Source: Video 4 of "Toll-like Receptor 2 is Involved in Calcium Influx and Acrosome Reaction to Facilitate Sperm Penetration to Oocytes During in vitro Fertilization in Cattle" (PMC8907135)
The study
The authors treat frozen-thawed bull sperm with an antagonist or an agonist of Toll-like receptor 2 (TLR2), an innate immune receptor found on the sperm head, and test fertilization in vitro, zona pellucida binding and penetration, motility, acrosome reaction and intracellular calcium.

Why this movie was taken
It is the TLR2 agonist sample of the single-cell calcium assay; a separate movie shows its 0.05% ethanol control. Swim-up sperm were pre-treated with Pam3Cys (100 ng/ml, 30 min), washed and loaded with Fluo-4 AM (green, brighter when intracellular calcium is higher). The calcium ionophore A23187 (1 µM) was added after the first five readings. Single field, fluorescence microscope, ×200. Images were taken every 1 min for the first five readings, then every 5 min; the printed clock runs from 00:00:00 to 01:00:00 (h:min:s). No scale bar is visible.

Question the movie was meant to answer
How does Fluo-4 fluorescence in individual agonist-treated sperm behave over the hour, before and after ionophore addition?

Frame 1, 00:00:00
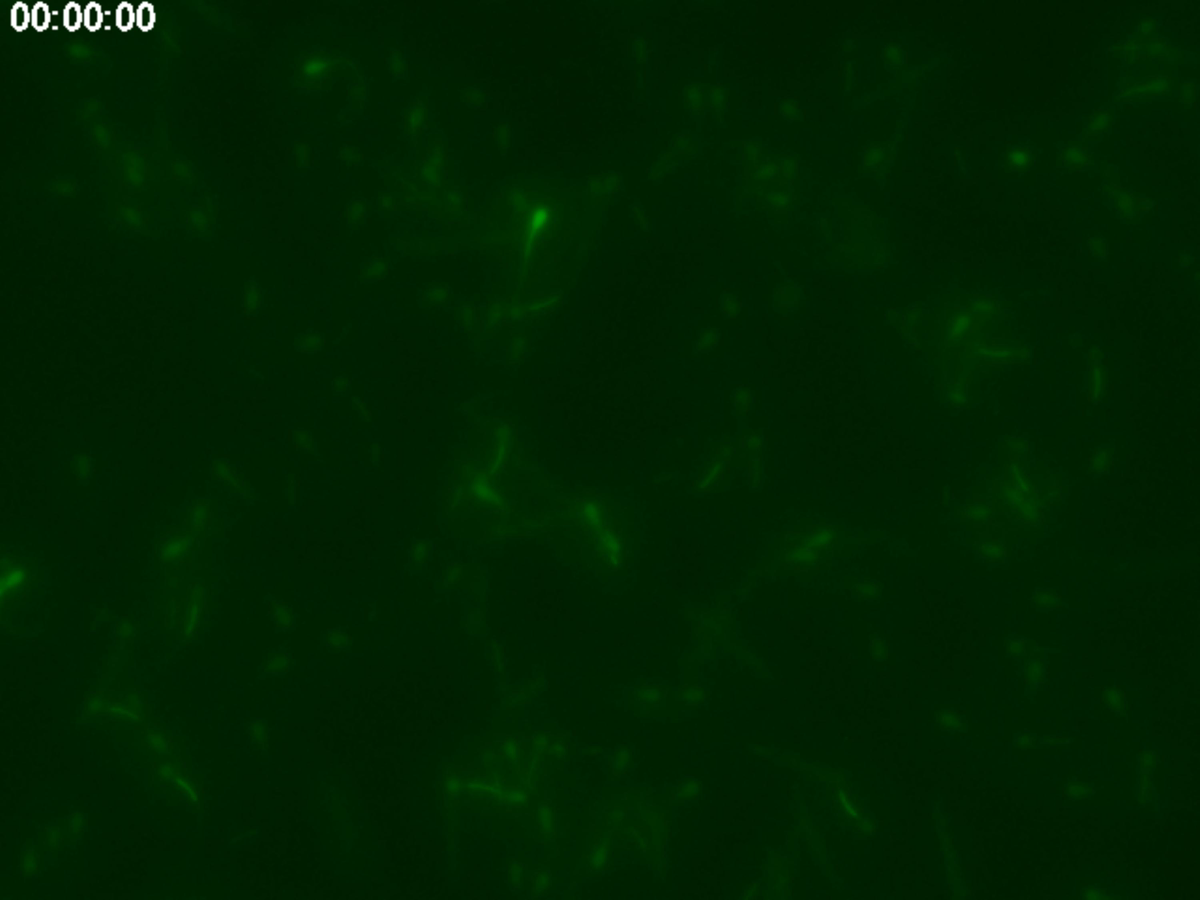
These are frozen-thawed bull sperm, cells stripped down to a flat head carrying nucleus and acrosome, a mitochondria-packed midpiece and a long flagellum. A resting sperm keeps cytosolic calcium low by pumping it out. In mammalian sperm generally, entry through the flagellar channel CatSper and release from internal stores raise it, driving hyperactivated beating and helping trigger acrosomal exocytosis. TLR2 on the head has already been engaged here by Pam3Cys. The experiment asks whether those cells hold or gain calcium over time, then how they respond when A23187 carries calcium across their membranes, bypassing their own channels.

At this pre-ionophore baseline, most sperm report low Fluo-4 signal, so faint that heads and tails show clearly only after brightening. The population is uneven: many cells show a weak oval head, some a brighter short rod that is probably the midpiece, and a few shine strongly. Those few may have high calcium, perhaps from freeze-thaw membrane damage, but dye loading, mitochondrial dye uptake and overlap in the clumped groups could also explain them, since Fluo-4 is not ratiometric. Without the control alongside, this frame cannot show whether Pam3Cys has shifted resting calcium; each cell's later change is the useful measure.

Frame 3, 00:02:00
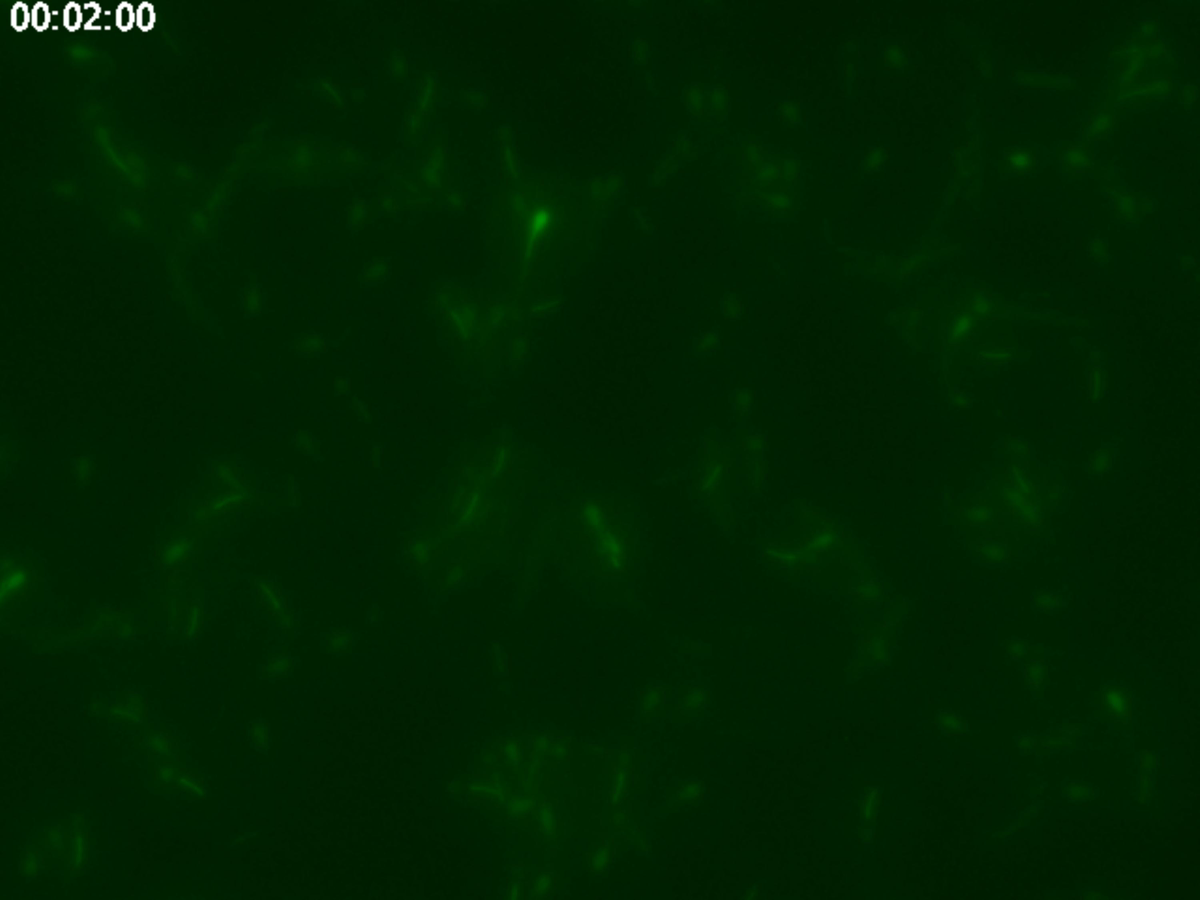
Before ionophore, the population holds its calcium roughly steady: cells that stay in place, including the strongly fluorescent sperm with its tapering midpiece, keep nearly the same Fluo-4 signal over two minutes. Two minutes without a general rise suggests that Pam3Cys, washed out before recording, is not driving a synchronous calcium wave now, although an earlier or small sustained effect would be missed. One sperm near the lower edge grows brighter across successive readings, possibly a spontaneous calcium rise, but tilt or overlap with another cell could do the same.

The main activity is motility. Faint streaks change place at every reading, probably sperm swimming during the exposure, and bright midpieces appear, leave or change angle around the clumps, where haze suggests beating flagella on attached cells. These sperm therefore still make ATP for dynein. A new bright rod is therefore more likely an arriving or turning cell than a calcium rise, so settled cells give the most reliable traces.

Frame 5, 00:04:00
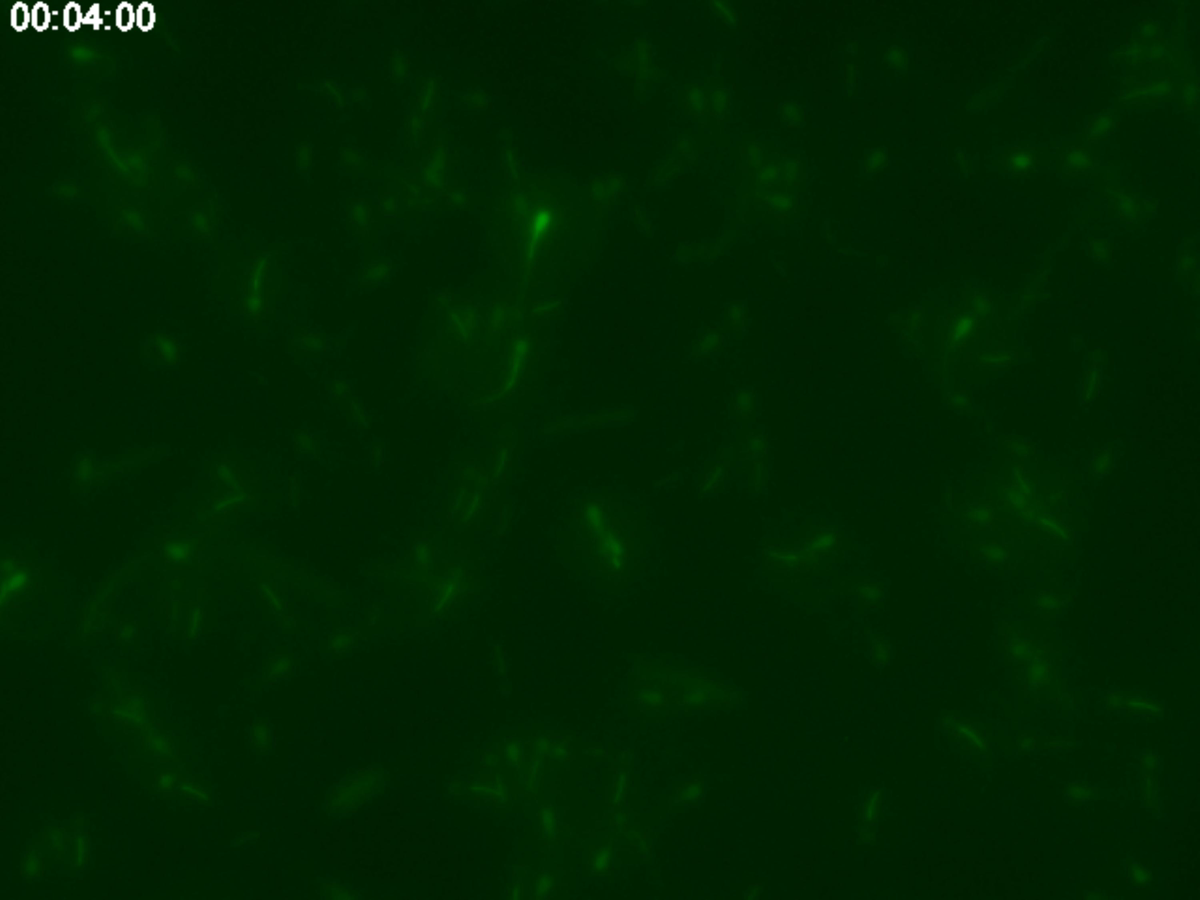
The sperm end the pre-ionophore baseline with calcium still level: settled cells, including the strongly fluorescent sperm and the bright two-lobed cell or pair near the centre, keep almost the same Fluo-4 signal through minute four. With pumps and leak apparently in balance, any later step can be judged against a flat start, although this does not show whether Pam3Cys changed the resting level.

Swimming continues. A sperm with a bright head and midpiece and a curved tail arrives just below the strongly fluorescent cell, and another appears in a formerly empty patch; both were absent a minute earlier, so arrival explains them better than sudden calcium entry. Their crisp outlines suggest they were slow or held at the head during exposure, but one bent tail cannot establish hyperactivation. The cells that stay in place are of two kinds. Some show a small crisp head with a thin straight midpiece and look inert. Others show only a soft oval head, and some of these rock slightly between readings, so they are probably live sperm stuck by the head whose beating tails smear out of view. Lost dye or tails lying out of focus could also hide a midpiece.

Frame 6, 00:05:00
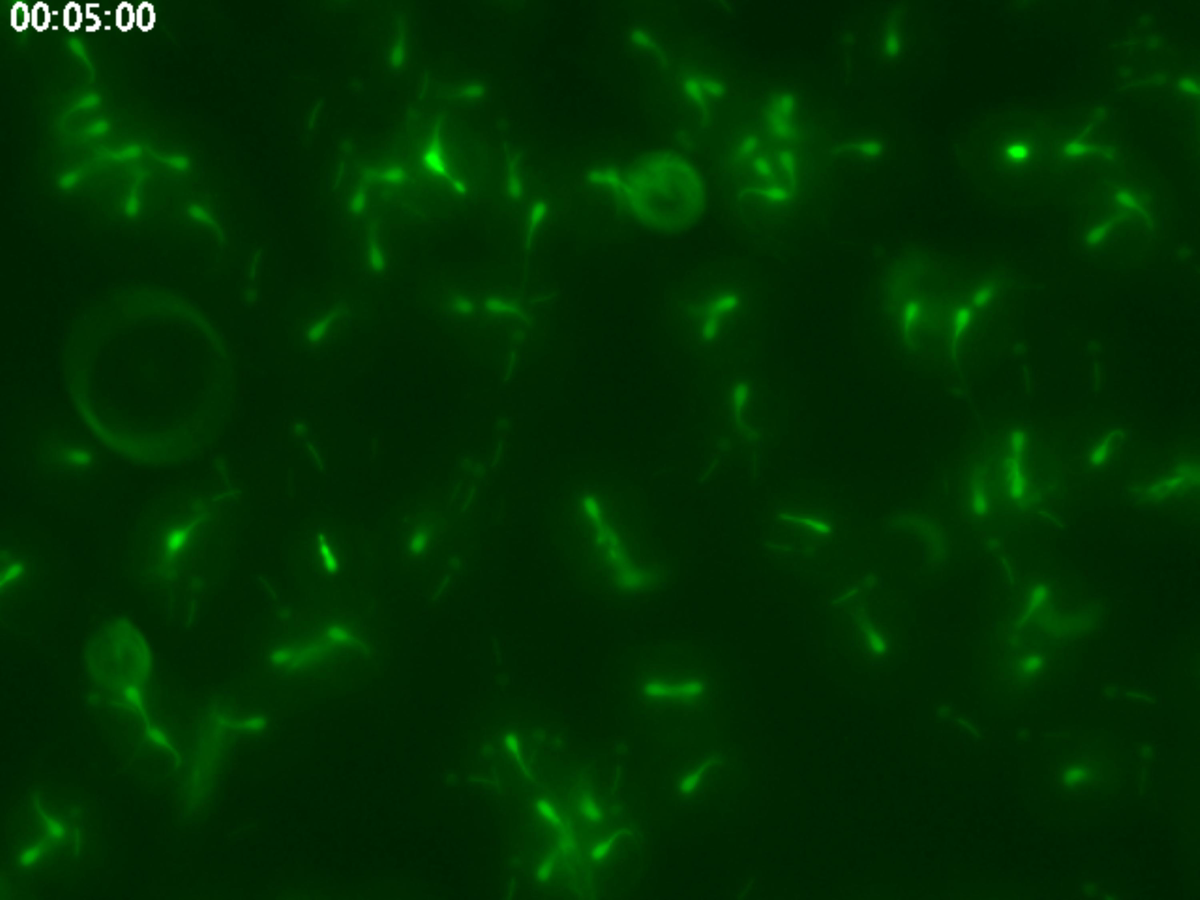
A23187 has now been added, and calcium has probably flooded into many sperm: the flat baseline gives way within a minute to strong Fluo-4 signal. Roughly half of the cells that had held their place are now bright. Two soft oval heads facing each other below the centre rise four- to five-fold into a bright head-to-head pair, so these weak ovals were loaded, calcium-poor cells rather than cells that had lost dye. Heads now shine and taper into the midpiece, as expected when the ionophore exchanges calcium for protons across membranes faster than the pumps can export it.

The response is selective, which argues against a simple exposure change. Small crisp heads with thin midpieces stay dim beside bright neighbours, probably because these cells have lost dye or membrane integrity. The strongly fluorescent sperm gains only about 15%, perhaps because its calcium was already high. The field and many sperm have also shifted, so not every pair of frames traces one cell; the large rings are probably out-of-focus cells.

Swimming streaks are fewer and bright cells look sharper. A23187 stops mouse sperm beating while it is present (PMC5024339), but one frame cannot establish that here, nor separate any Pam3Cys effect.

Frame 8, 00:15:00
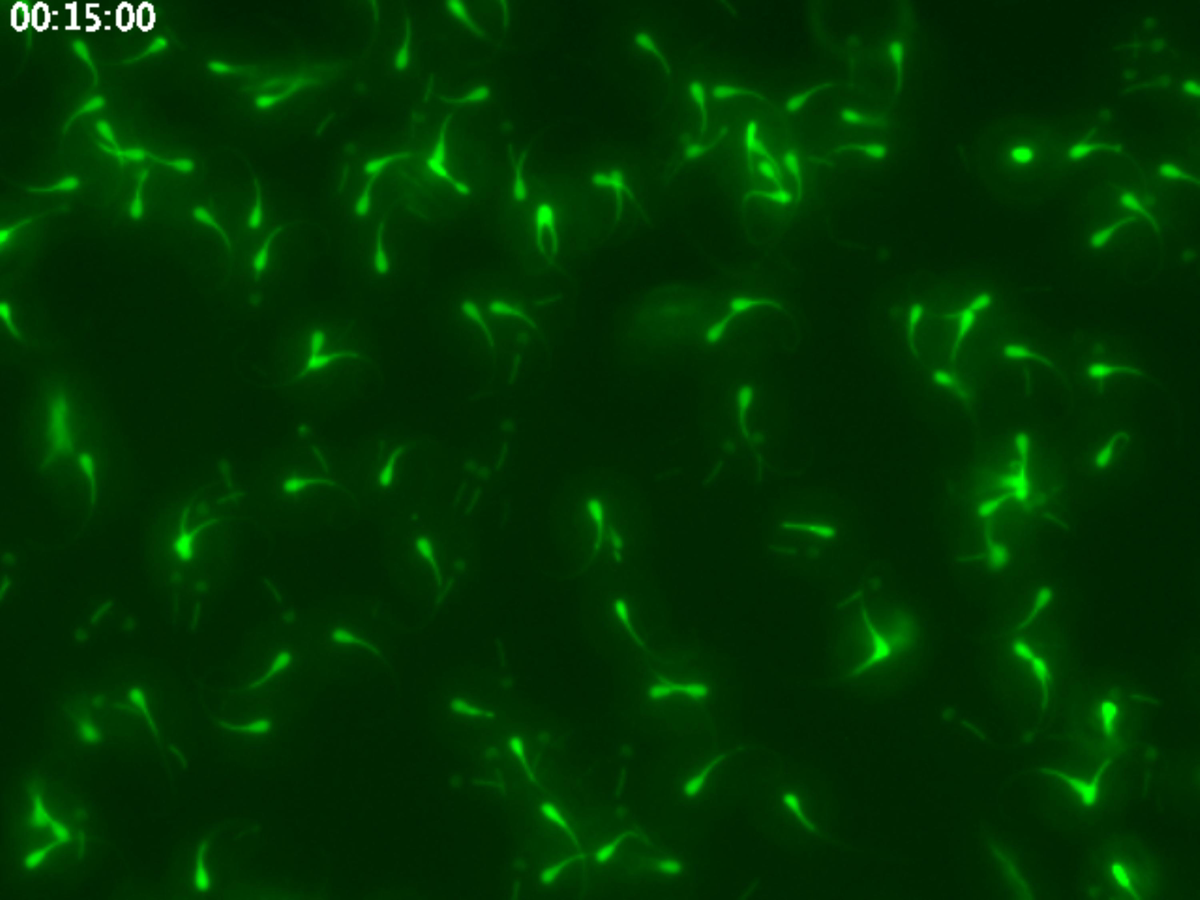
The responding sperm go on gaining calcium signal after the first jump and are probably losing propulsion. Cells that stay in place, such as the head-to-head pair below the centre, become half again to nearly twice as Fluo-4 bright between five and fifteen minutes. A23187 leak therefore seems to keep outpacing calcium export, rather than causing a brief spike that the pumps clear. Sharper outlines account for some of the gain, since dim neighbours also brighten modestly.

Many bright sperm now lie sharply outlined, several with tails held in one-sided arcs, and most hold their positions over the last five minutes. The faint cells were already crisp at five minutes, so the sharpening reflects bright cells settling or ceasing to beat more than refocusing. In mouse sperm A23187 abolishes motility until it is removed (PMC5024339), and bull sperm washed after 1 µM A23187 swim hyperactively (PMC10766357); arrest while the drug stays on would fit this. Arrest is incomplete: some sperm still arrive, and hazy tails around single heads suggest tethered beating, though overlapping cells could look similar.

The dim cells remain far weaker than responders, as expected if they retain little Fluo-4. More bright cells probably means more settling, not more cells responding. Acrosomal exocytosis cannot be read from this dye.

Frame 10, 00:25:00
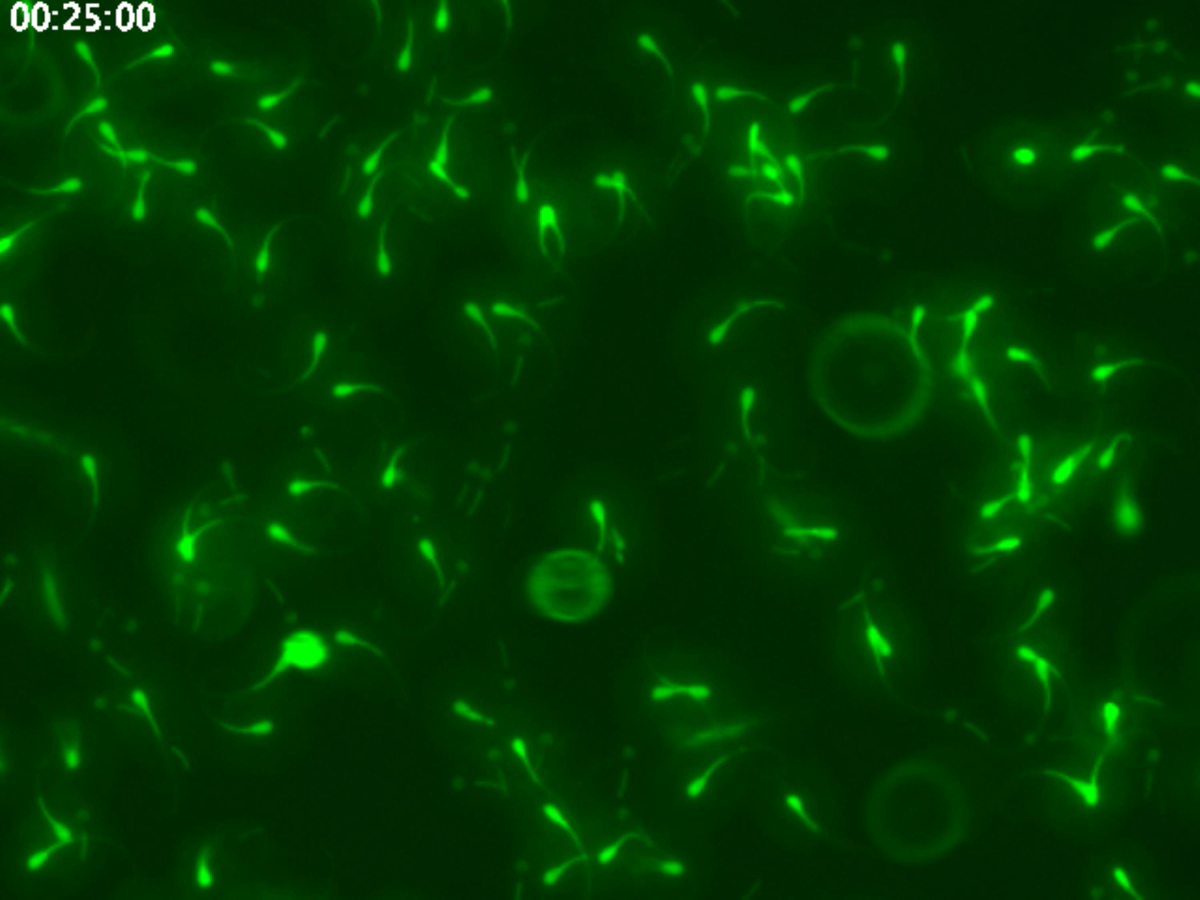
The sperm are holding their calcium load, but one responder has lost its signal. Just right of centre, two bright sperm lay joined, one head against the other's tail; between twenty and twenty-five minutes the upper head drops by about 60%, leaving a faint head and its thin midpiece in the same place. Its partner stays bright, so bleaching or focus does not explain it. With A23187 present the pumps are unlikely to clear calcium this fast, and Fluo-4 leaking through a failed membrane fits best.

Other settled cells, including the head-to-head pair below the centre, are about 10% brighter than at fifteen minutes, a much slower climb than before. A23187 entry therefore still matches or exceeds export, although the brightest heads are saturated. Dim neighbours remain dim.

Most settled sperm keep their positions and tail curves, consistent with motor arrest. Several V-shaped tails keep one shape for ten minutes, suggesting fixed bends or overlaps. Others still swim or drift, and streaks persist. The larger rings are probably cells floating out of focus.

A large, intensely bright body now covers the head of a settled sperm. A round or slightly defocused cell landing there seems likelier than a swollen head or calcium surge.

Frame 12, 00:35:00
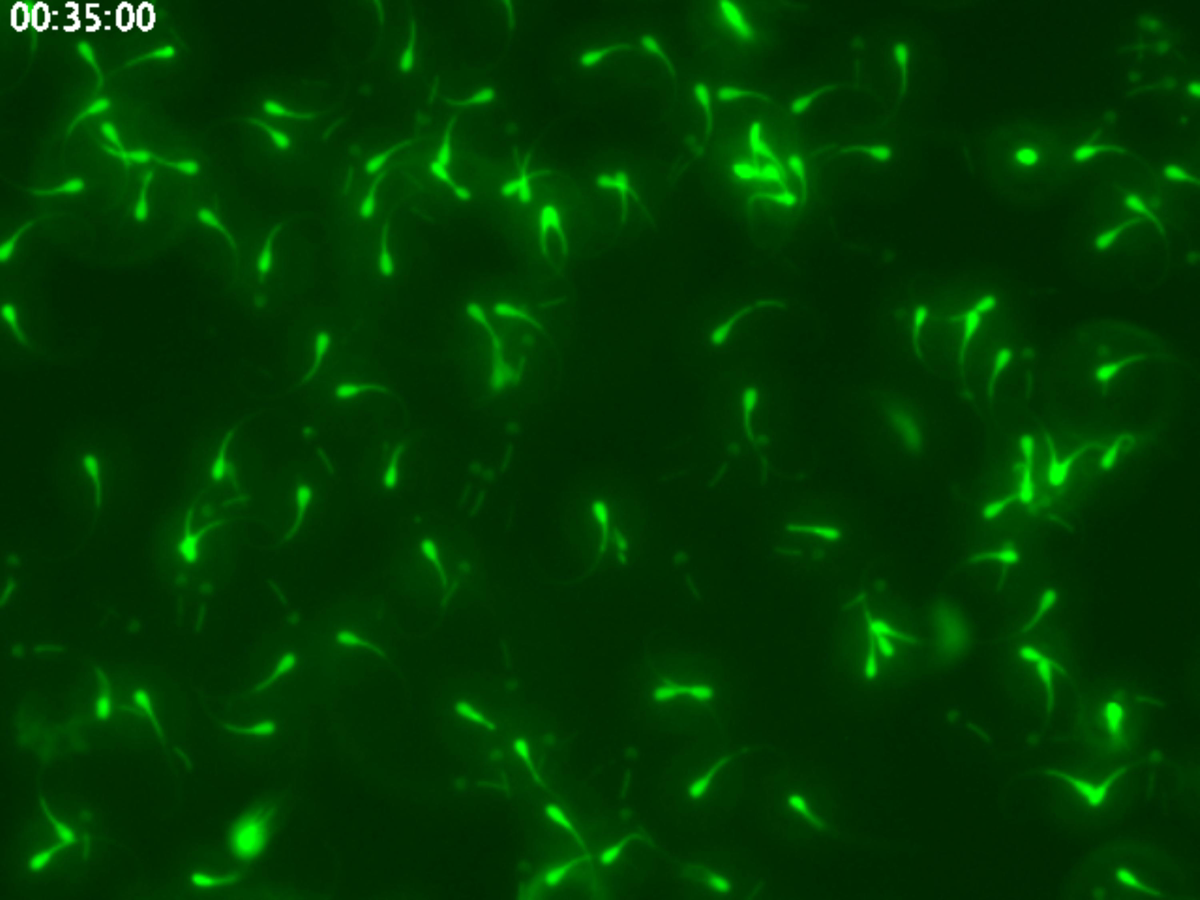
The responding sperm still carry their calcium load thirty minutes after the ionophore. Settled cells, such as the head-to-head pair below the centre, have gained about another 10% in Fluo-4 signal since twenty-five minutes, with no wave of fading. Entry may thus still slightly exceed export, although dim cells drift up a little too, so part of the gain may be optical, and saturated heads could hide a slow change. Bright cells are mostly keeping their dye, and so probably an intact plasma membrane. The sperm right of centre that lost its signal has not recovered, which fits dye escape, while its joined partner stays bright.

The large bright body has gone, leaving a sperm with a normal head and curved tail, so it was a transient overlying cell rather than head swelling.

Most settled sperm keep their place and tail arc, as expected for an arrested axoneme, but settling is reversible: some bright cells left their sites while others joined clumps, including the one right of centre, which now shows several heads. One V-shaped figure near the lower right has opened wider, so at least some of these can still pivot. Residual beating could explain this, but so could drift, which probably carries the blurred cells and fading rings.

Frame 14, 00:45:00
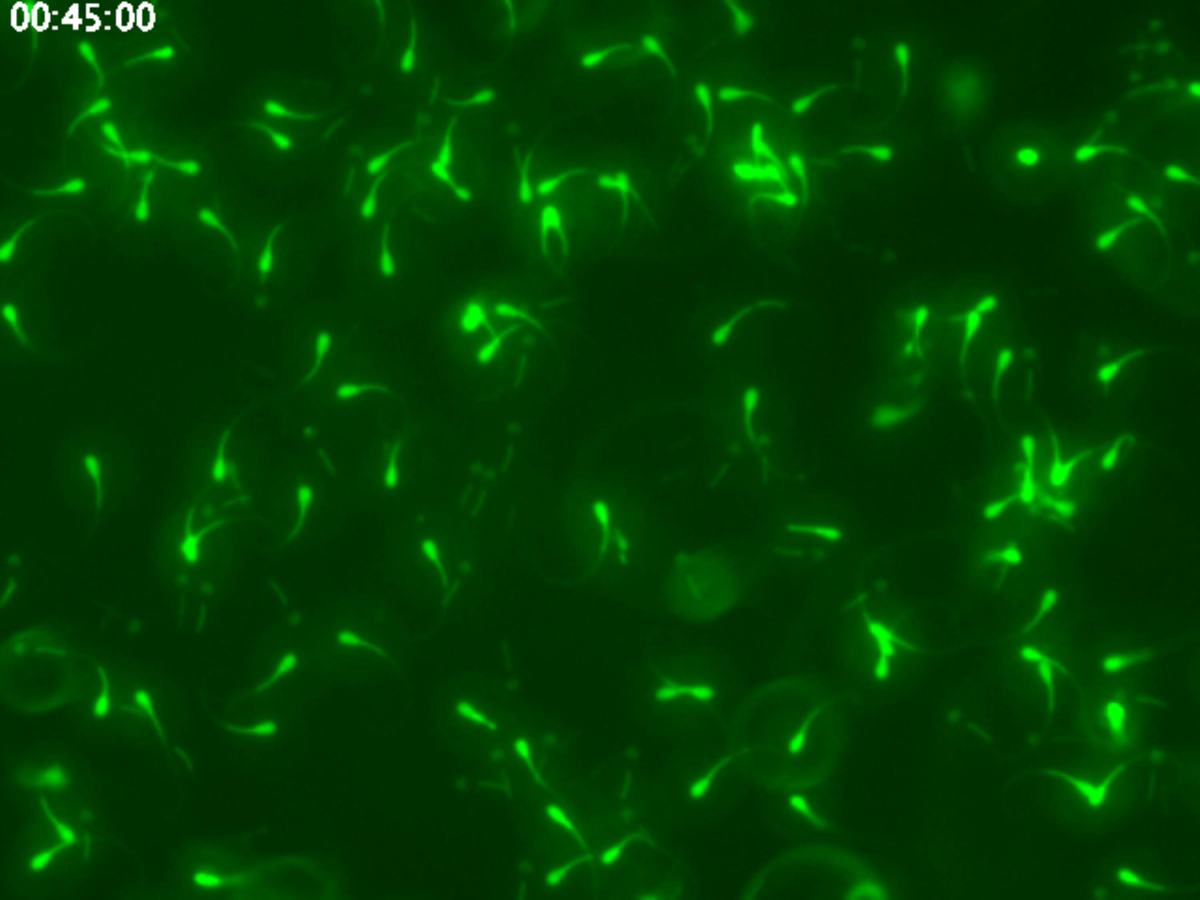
The responding sperm keep a near-plateau forty minutes after the ionophore: settled cells, including the head-to-head pair, change little in Fluo-4 signal over these ten minutes, and their dim neighbours stay dim. Holding dye this long still argues against widespread membrane rupture, although saturation could mask a slow drift in calcium. One head at lower centre drops by more than half at forty minutes and is bright again at forty-five while its midpiece stays put. Lost dye could not return, so the head probably tilted out of focus, though a calcium fluctuation is possible.

Residual movement is now clearer in a few attached cells. Near the right edge, a sperm keeps its head in place while its tail points one way at thirty-five minutes, the other at forty, and back at forty-five. A bright sperm touching a settled cell's tail, left of the right-hand clump, is replaced by smears five minutes later, so it moved during the exposure or left. Tethered beating fits both, with passive pivoting as the alternative.

Elsewhere sperm appeared in empty patches or left. A multi-tailed figure above the centre gave way to two separate sperm, so it was probably an overlap or loose contact. The widened V near the lower right has kept its shape for ten minutes. Motor arrest still looks widespread but incomplete, and drift remains an alternative for the movers.

